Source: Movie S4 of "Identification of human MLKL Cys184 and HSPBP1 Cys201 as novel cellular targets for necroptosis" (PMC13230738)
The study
The authors study necroptosis, a caspase-independent form of regulated cell death, using parthenolide (PTL), a plant sesquiterpene lactone, and derivatives they synthesised from it. They test these compounds in human and mouse cell lines and look for the proteins they bind.

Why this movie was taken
It is the compound-treated member of a pair; the partner movie shows cells given TSZ. Human colon cancer HT-29 cells were pretreated with the derivative PTL-11 (0.5 µM), then given TSZ (TNFα, SM164 and z-VAD-FMK), the mixture used to induce necroptosis. Single greyscale panel from live-cell super-resolution panoramic microscopy (MH-HoliView) at 37 °C and 5% CO2. No dye or fluorescent marker is described, and the paper does not say what the bright structures are. By the methods, timing starts when TNF is added and images are taken every 5 min; the printed clock (read as h:min) runs from 00:00 to 07:25. Scale bar 10 µm.

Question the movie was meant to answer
What happens to the shape and integrity of HT-29 cells over several hours of TSZ after PTL-11 pretreatment?

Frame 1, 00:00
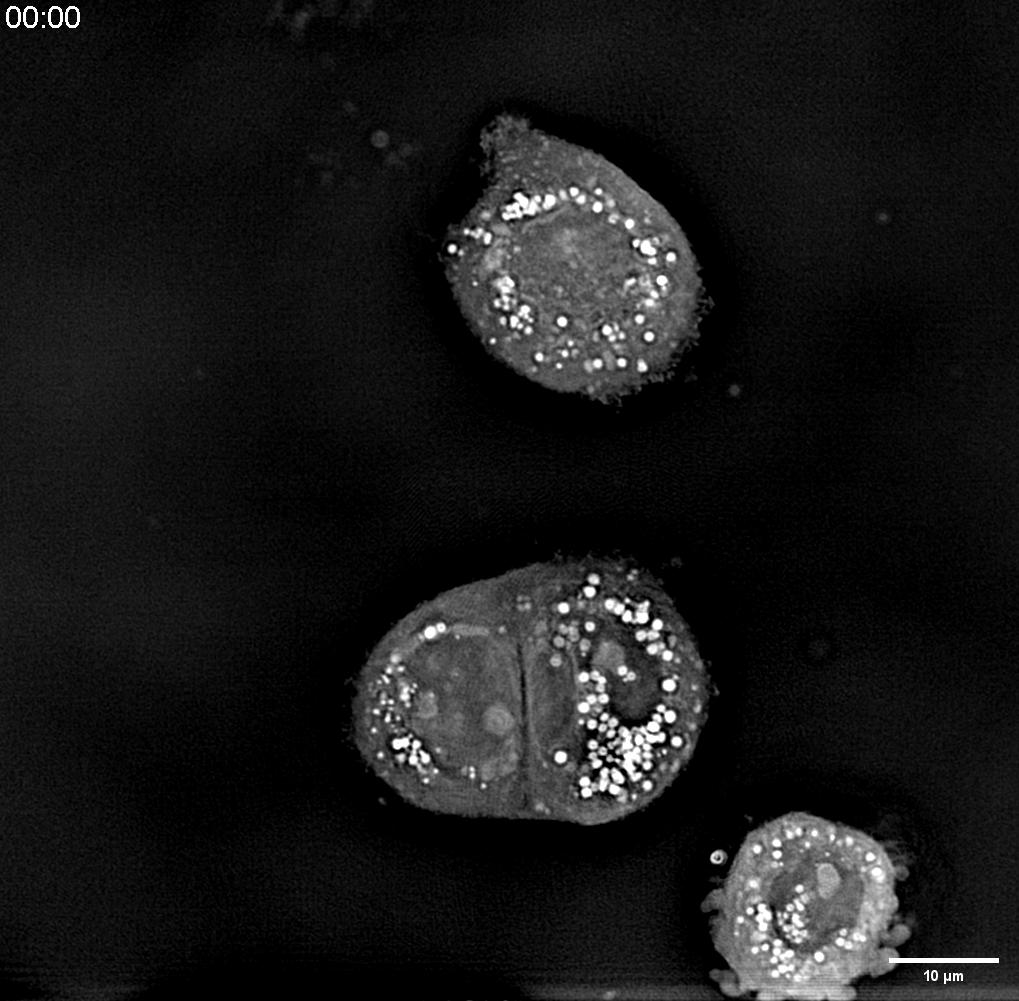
HT-29 cells are colon carcinoma epithelial cells that carry RIPK3 and MLKL, so they can die by necroptosis. From other work, TNFα engages TNFR1, SM164 removes the cIAPs that keep RIPK1 in survival signalling, and z-VAD blocks caspase-8, which would otherwise cleave RIPK1 and RIPK3. RIPK1 and RIPK3 then assemble, RIPK3 phosphorylates MLKL, and MLKL oligomers breach the plasma membrane, so the cell swells and leaks. The experiment asks whether PTL-11 pretreatment alters that outcome; shape and integrity are the only readouts, since no marker reports the pathway.

As TNF goes in, the cells still hold their contents. The solitary upper cell has an even cytoplasm, a fine fringe of microvilli or short filopodia and one blunt protrusion. The central pair press together along a straight contact, and the left partner shows a large nucleus with distinct nucleoli. Dense round bodies, probably lipid droplets, ring the nuclei and crowd the right partner.

The smallest cell, at the lower edge, is already rounded and denser, with blunt blebs around its margin. Because this precedes any plausible TSZ response, it probably reflects prior stress, poor attachment or the pretreatment, and makes this cell a poor baseline.

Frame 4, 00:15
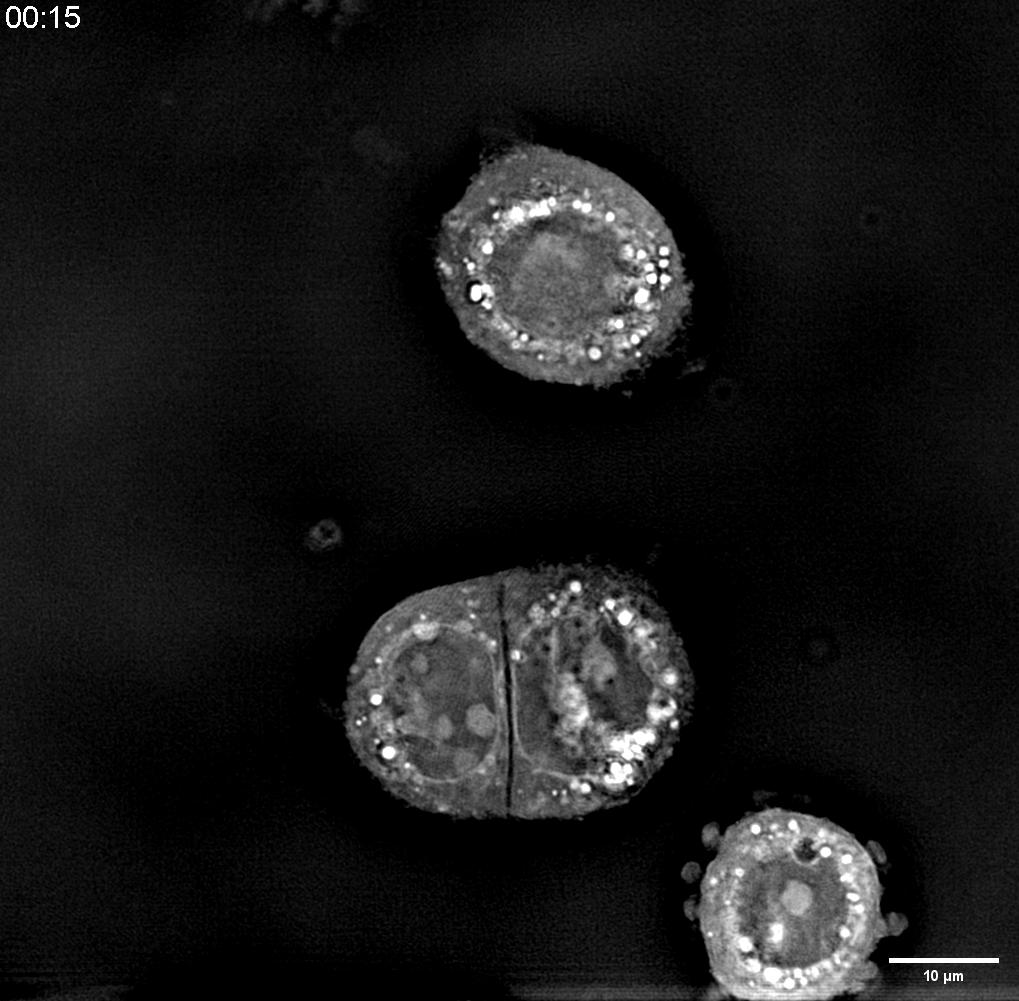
All the cells keep their plasma membranes closed through the first quarter hour, which fits the expected timing: in other work, TNFR1 signalling complexes form within minutes, but MLKL-driven rupture usually takes much longer.

The upper cell steadily draws in its blunt protrusion and becomes rounder, probably through actomyosin contraction or weakened adhesion, without evident swelling. The central pair hold their straight contact while their nuclear envelopes and nucleoli come into clearer view. The right partner shows fewer separate droplets, and its nucleus now looks large and possibly folded or lobed. Because nuclear detail sharpens as droplets vanish, a shifted optical plane explains this better than rapid lipid consumption, though droplets may also be moving.

The lower cell keeps changing its blebs and stays dense, so its cortex is still active and its contents are retained. A low-density vacuole enlarges near its nucleus, possibly a swollen endosome or macropinosome; its cause cannot be assigned to TSZ or PTL-11 here.

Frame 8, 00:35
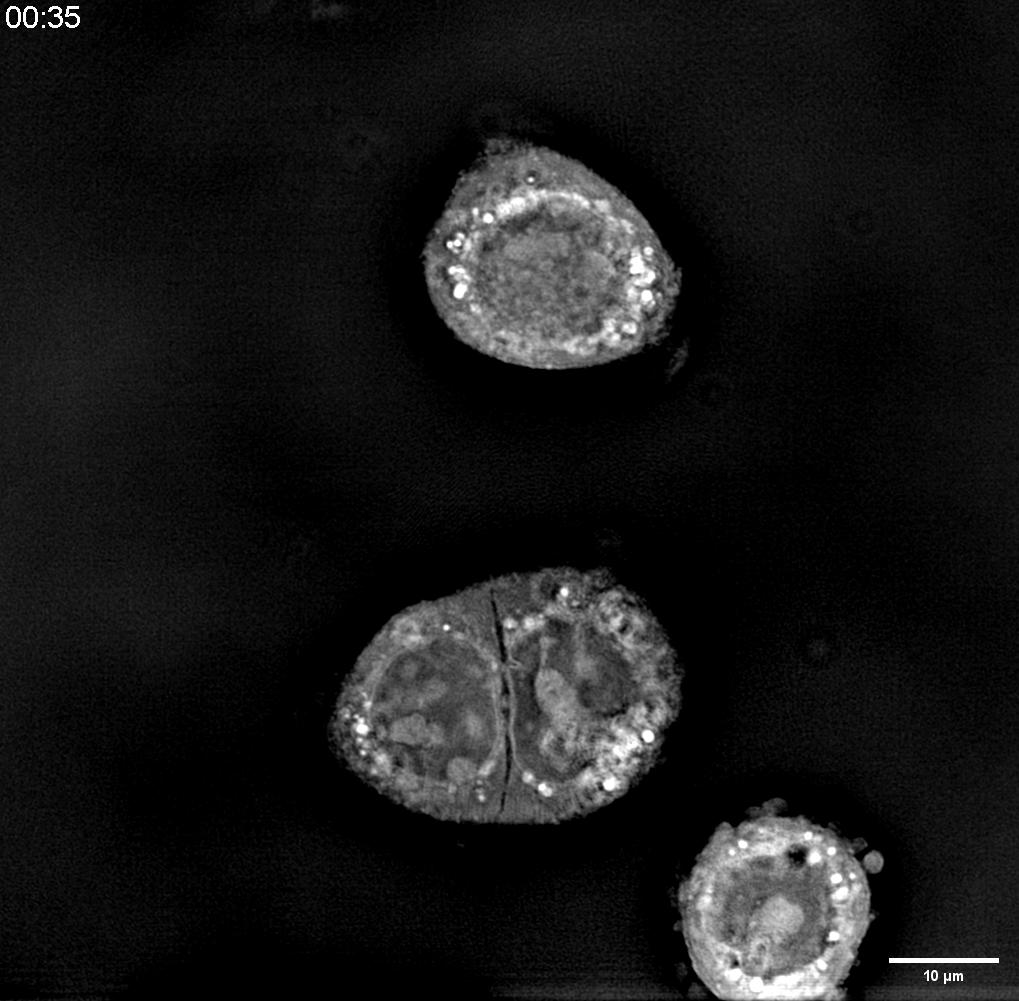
All the HT-29 cells still hold their contents at 35 min, with no sustained swelling or loss of cytoplasmic density, so nothing yet resembles MLKL-driven rupture. It is too early to credit PTL-11, because TSZ alone usually needs longer.

The lower cell's blebs come and go between successive images, including a large cluster that appears and is gone within minutes. Such turnover suggests that actomyosin is rebuilding the cortex and pulling blebs back, which a permeabilised cell could hardly sustain. Its vacuole stops enlarging and ends smaller and irregular, so the earlier growth was not a progressive trend.

The central pair stay joined, but their straight cleft bends and becomes interrupted midway, where the two nuclei lie closest. The membranes are probably moving closer there through adhesion or tension changes, though a focus shift could contribute. The right partner's nucleus now shows a smooth, elongated body, probably a nucleolus, joined to a thin line that may be an envelope fold.

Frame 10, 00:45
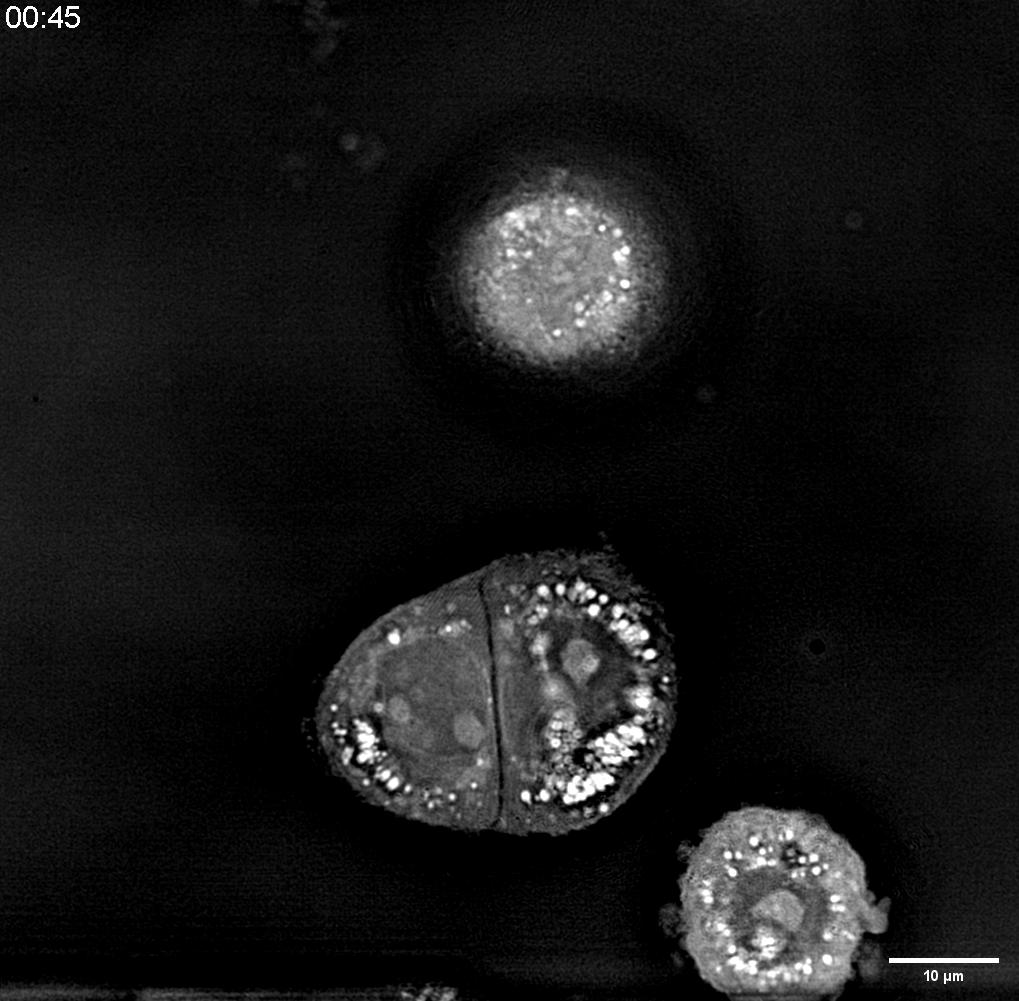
The HT-29 cells most likely did not reorganise here; the optical plane now cuts them at a different height. Little alters up to 00:40, then all four cells change together within five minutes, which a shared focus shift explains better than simultaneous cell responses. The upper cell's smaller, hazy-edged profile is therefore probably a slice near one of its poles, not shrinkage or rupture, although rounding or partial detachment could contribute.

The new plane reveals droplet stores that persisted out of view: dense clusters reappear around the right partner's nucleus and along the left partner's outer side, which weakens any case for lipid consumption. The pair's cleft is again continuous, so its interruption at 00:35 probably reflected the level of the section rather than changing adhesion.

The central pair and lower cell keep defined borders and nucleoli, and the lower cell still carries blebs, now in clusters at its sides. Nothing indicates membrane failure, but cell sizes cannot be compared across this jump.

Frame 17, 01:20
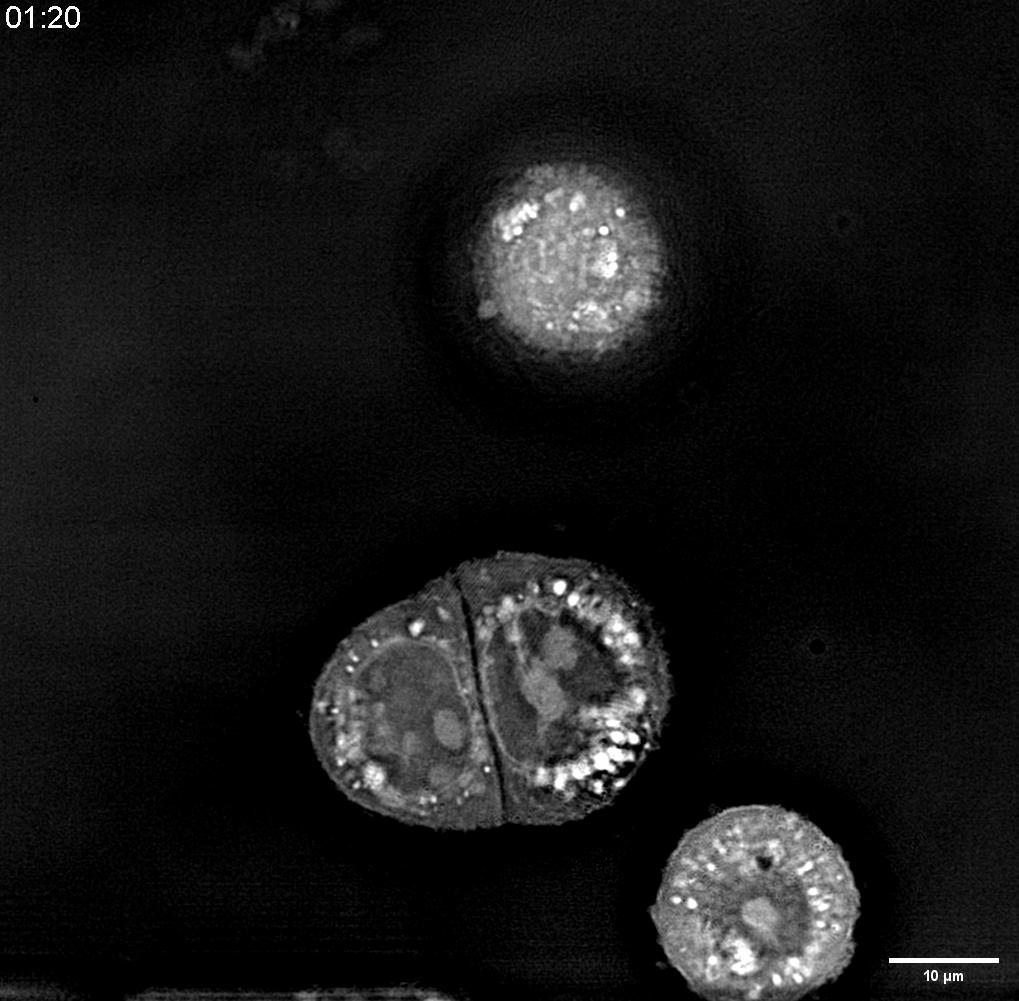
The lower HT-29 cell calms its surface instead of progressing toward rupture. It still carries several blebs at 00:50, but they thin out over the next half hour, leaving a nearly smooth, finely fringed margin by 01:20. Its cortex has probably regained firm attachment to the membrane, so the early blebbing looks more like transient stress than the start of lysis. The cell is slightly wider, yet its cytoplasm stays dense; resorbed blebs, slight spreading or a changed section fit as well as mild swelling. Its vacuole grows again, then shrinks, so it remains reversible.

The central pair keep their contact and droplets. The right nucleus's thin line persists, running from the envelope to the elongated nucleolus, which strengthens the envelope-fold reading; in other cells, nucleoli often sit against such folds.

The upper cell is still compact, its droplets now gathered in patches, with a small bleb at its edge. Nothing indicates leakage, but PTL-11 cannot yet be credited.

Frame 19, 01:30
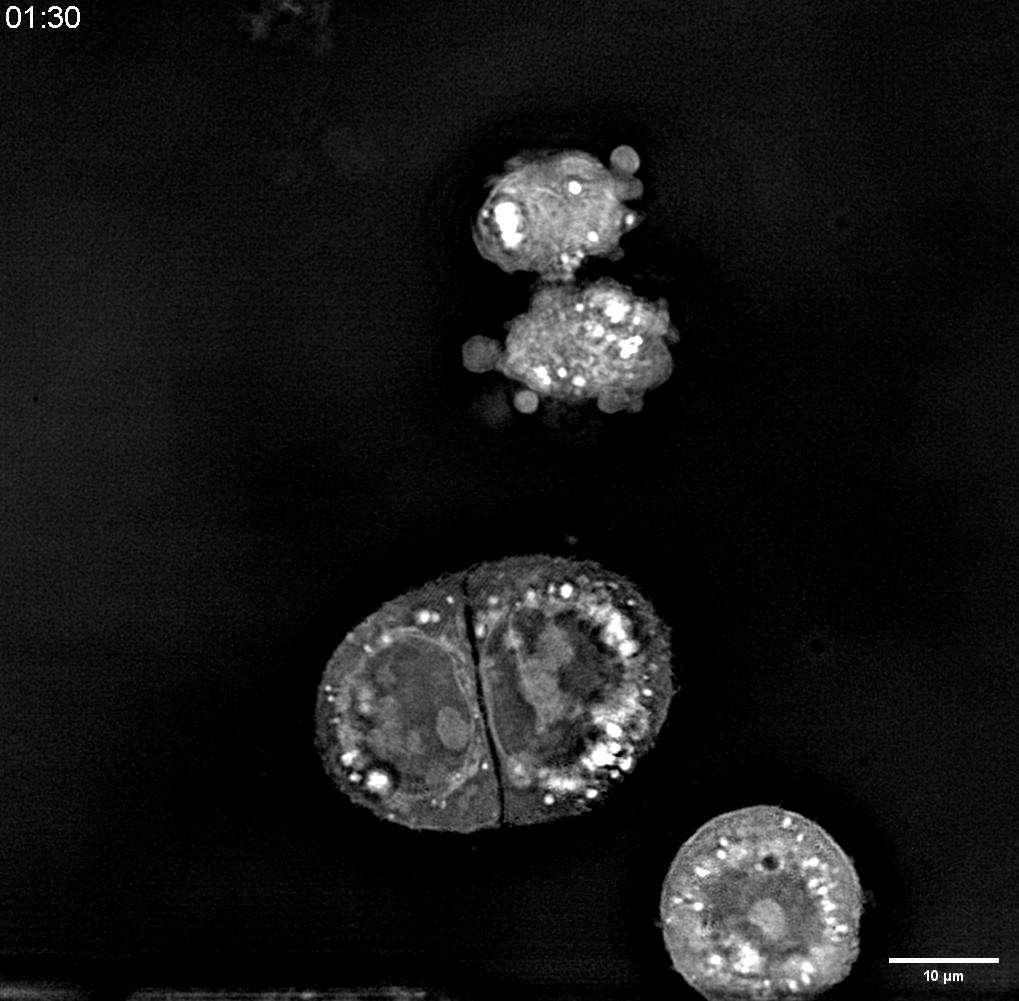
The upper HT-29 cell is dividing. It goes from a sphere at 01:20 to an elongated body with blebs concentrated at its ends at 01:25, and by 01:30 a furrow has split it into two similar-sized daughters joined by a narrow bridge. The speed and symmetry fit anaphase elongation followed by RhoA-driven closure of an actomyosin ring. Chromosomes and spindle cannot be made out, but apoptotic fragmentation is less likely: the halves are nearly equal, and z-VAD should block caspases.

In other dividing cells, polar blebs relieve the pressure raised by cortical contraction, so these need not signal death. Both daughters stay dense and receive bright droplets, and abscission is not yet visible.

The earlier rounding and compact profile, attributed to contraction, weak adhesion or focus, now look at least partly like mitotic rounding.

The central pair and the smooth lower cell remain intact. Division shows that this cell could still complete furrowing under TSZ plus PTL-11, but does not prove protection.

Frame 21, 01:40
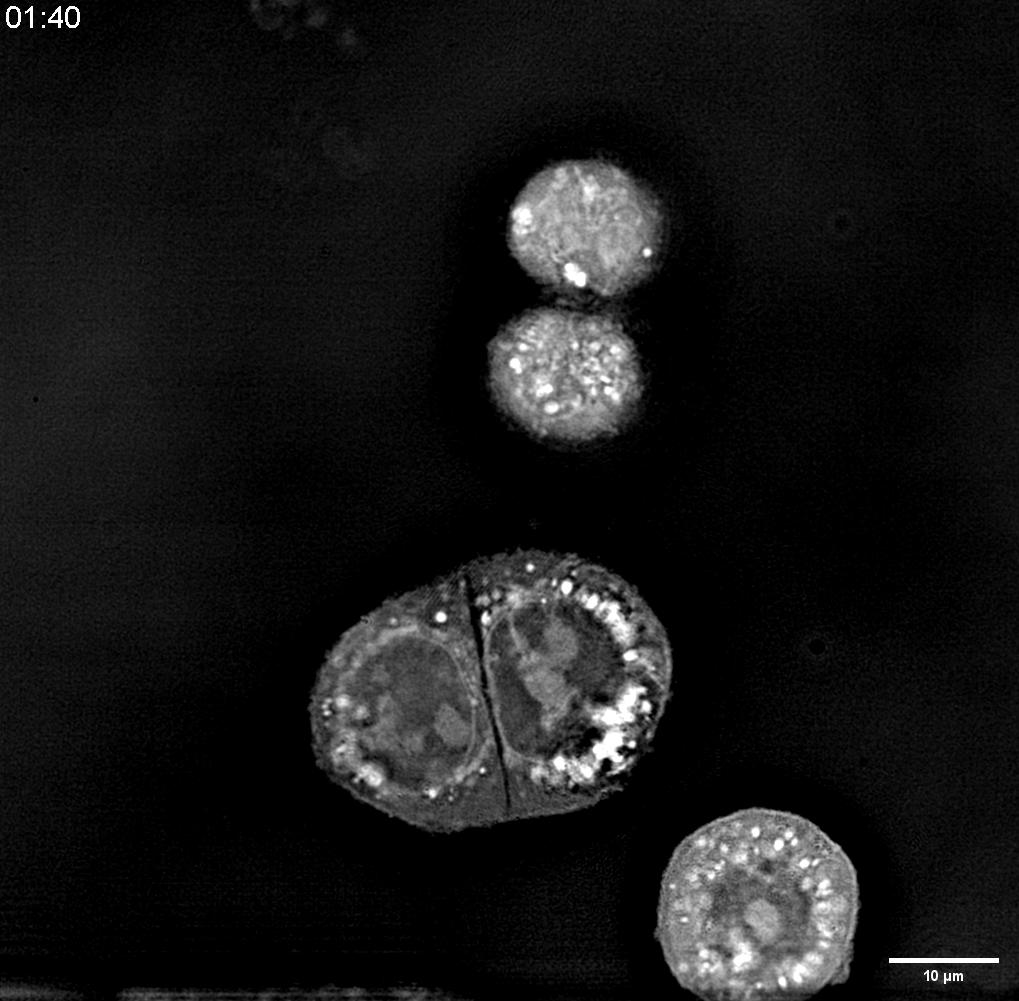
The two daughter HT-29 cells are settling after furrowing rather than breaking up. Their polar blebs shrink to a few small bumps by 01:35 and are gone by 01:40, leaving two rounded, similar-sized cells. This probably reflects actomyosin pulling the blebs back as cortical contraction eases after ring closure. The rapid recovery, with dense cytoplasm retained, strengthens the division reading and argues against apoptotic fragmentation or membrane rupture.

The daughters stay side by side, with only faint, hazy material between them. The bridge may be thinning toward a midbody or lying partly outside the optical plane, so abscission cannot be judged. No clear nuclear envelopes are visible yet. The lower daughter shows more droplets, which could mean uneven inheritance or simply a different slice.

The central pair remain joined, with intact borders and nucleoli. The lower cell regains a small bulge at its margin, so its cortex is not fully quiet, but its cytoplasm remains dense.

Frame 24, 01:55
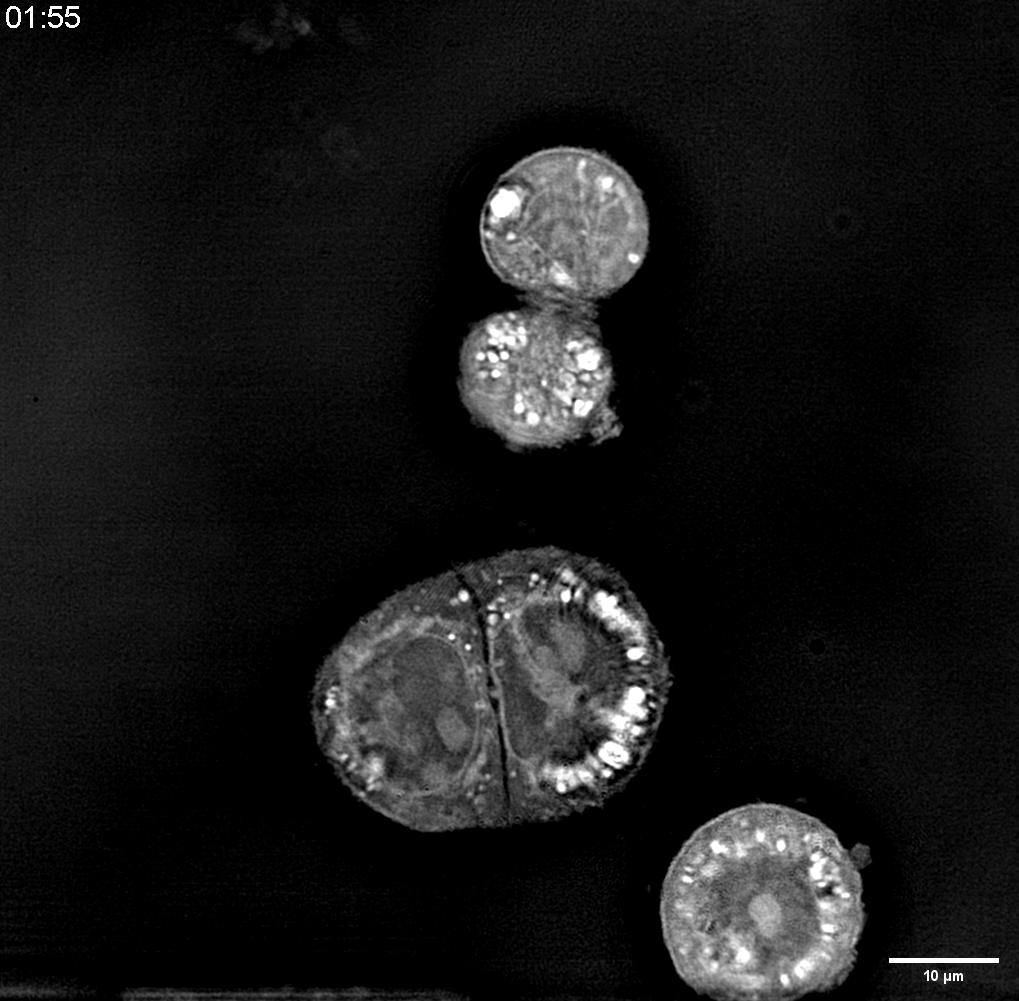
The two daughter HT-29 cells are probably leaving mitosis and reordering their interiors. Curved boundaries around smoother areas sharpen inside the upper daughter by 01:55, consistent with a nuclear envelope re-forming around decondensing chromatin, though no closed nucleus or nucleolus can be identified. Its droplets build into one large, dense mass at the outer edge by 01:50, probably by clustering or fusion. The lower daughter's droplets also collect in clusters on opposite sides, probably through transport or exclusion by a growing nucleus.

The upper daughter looks slightly wider, with a crisp, continuous rim, mostly in the last five minutes. Spreading, a more equatorial section or mild swelling could explain this, but its membrane shows no breach. Hazy strands still link the daughters, so abscission remains unresolved. The lower daughter puts out a small ragged protrusion at 01:55, so its cortex is not fully settled.

The central pair and the lower cell stay intact; the latter has a new small bleb but retains a clear nucleolus and dense cytoplasm.

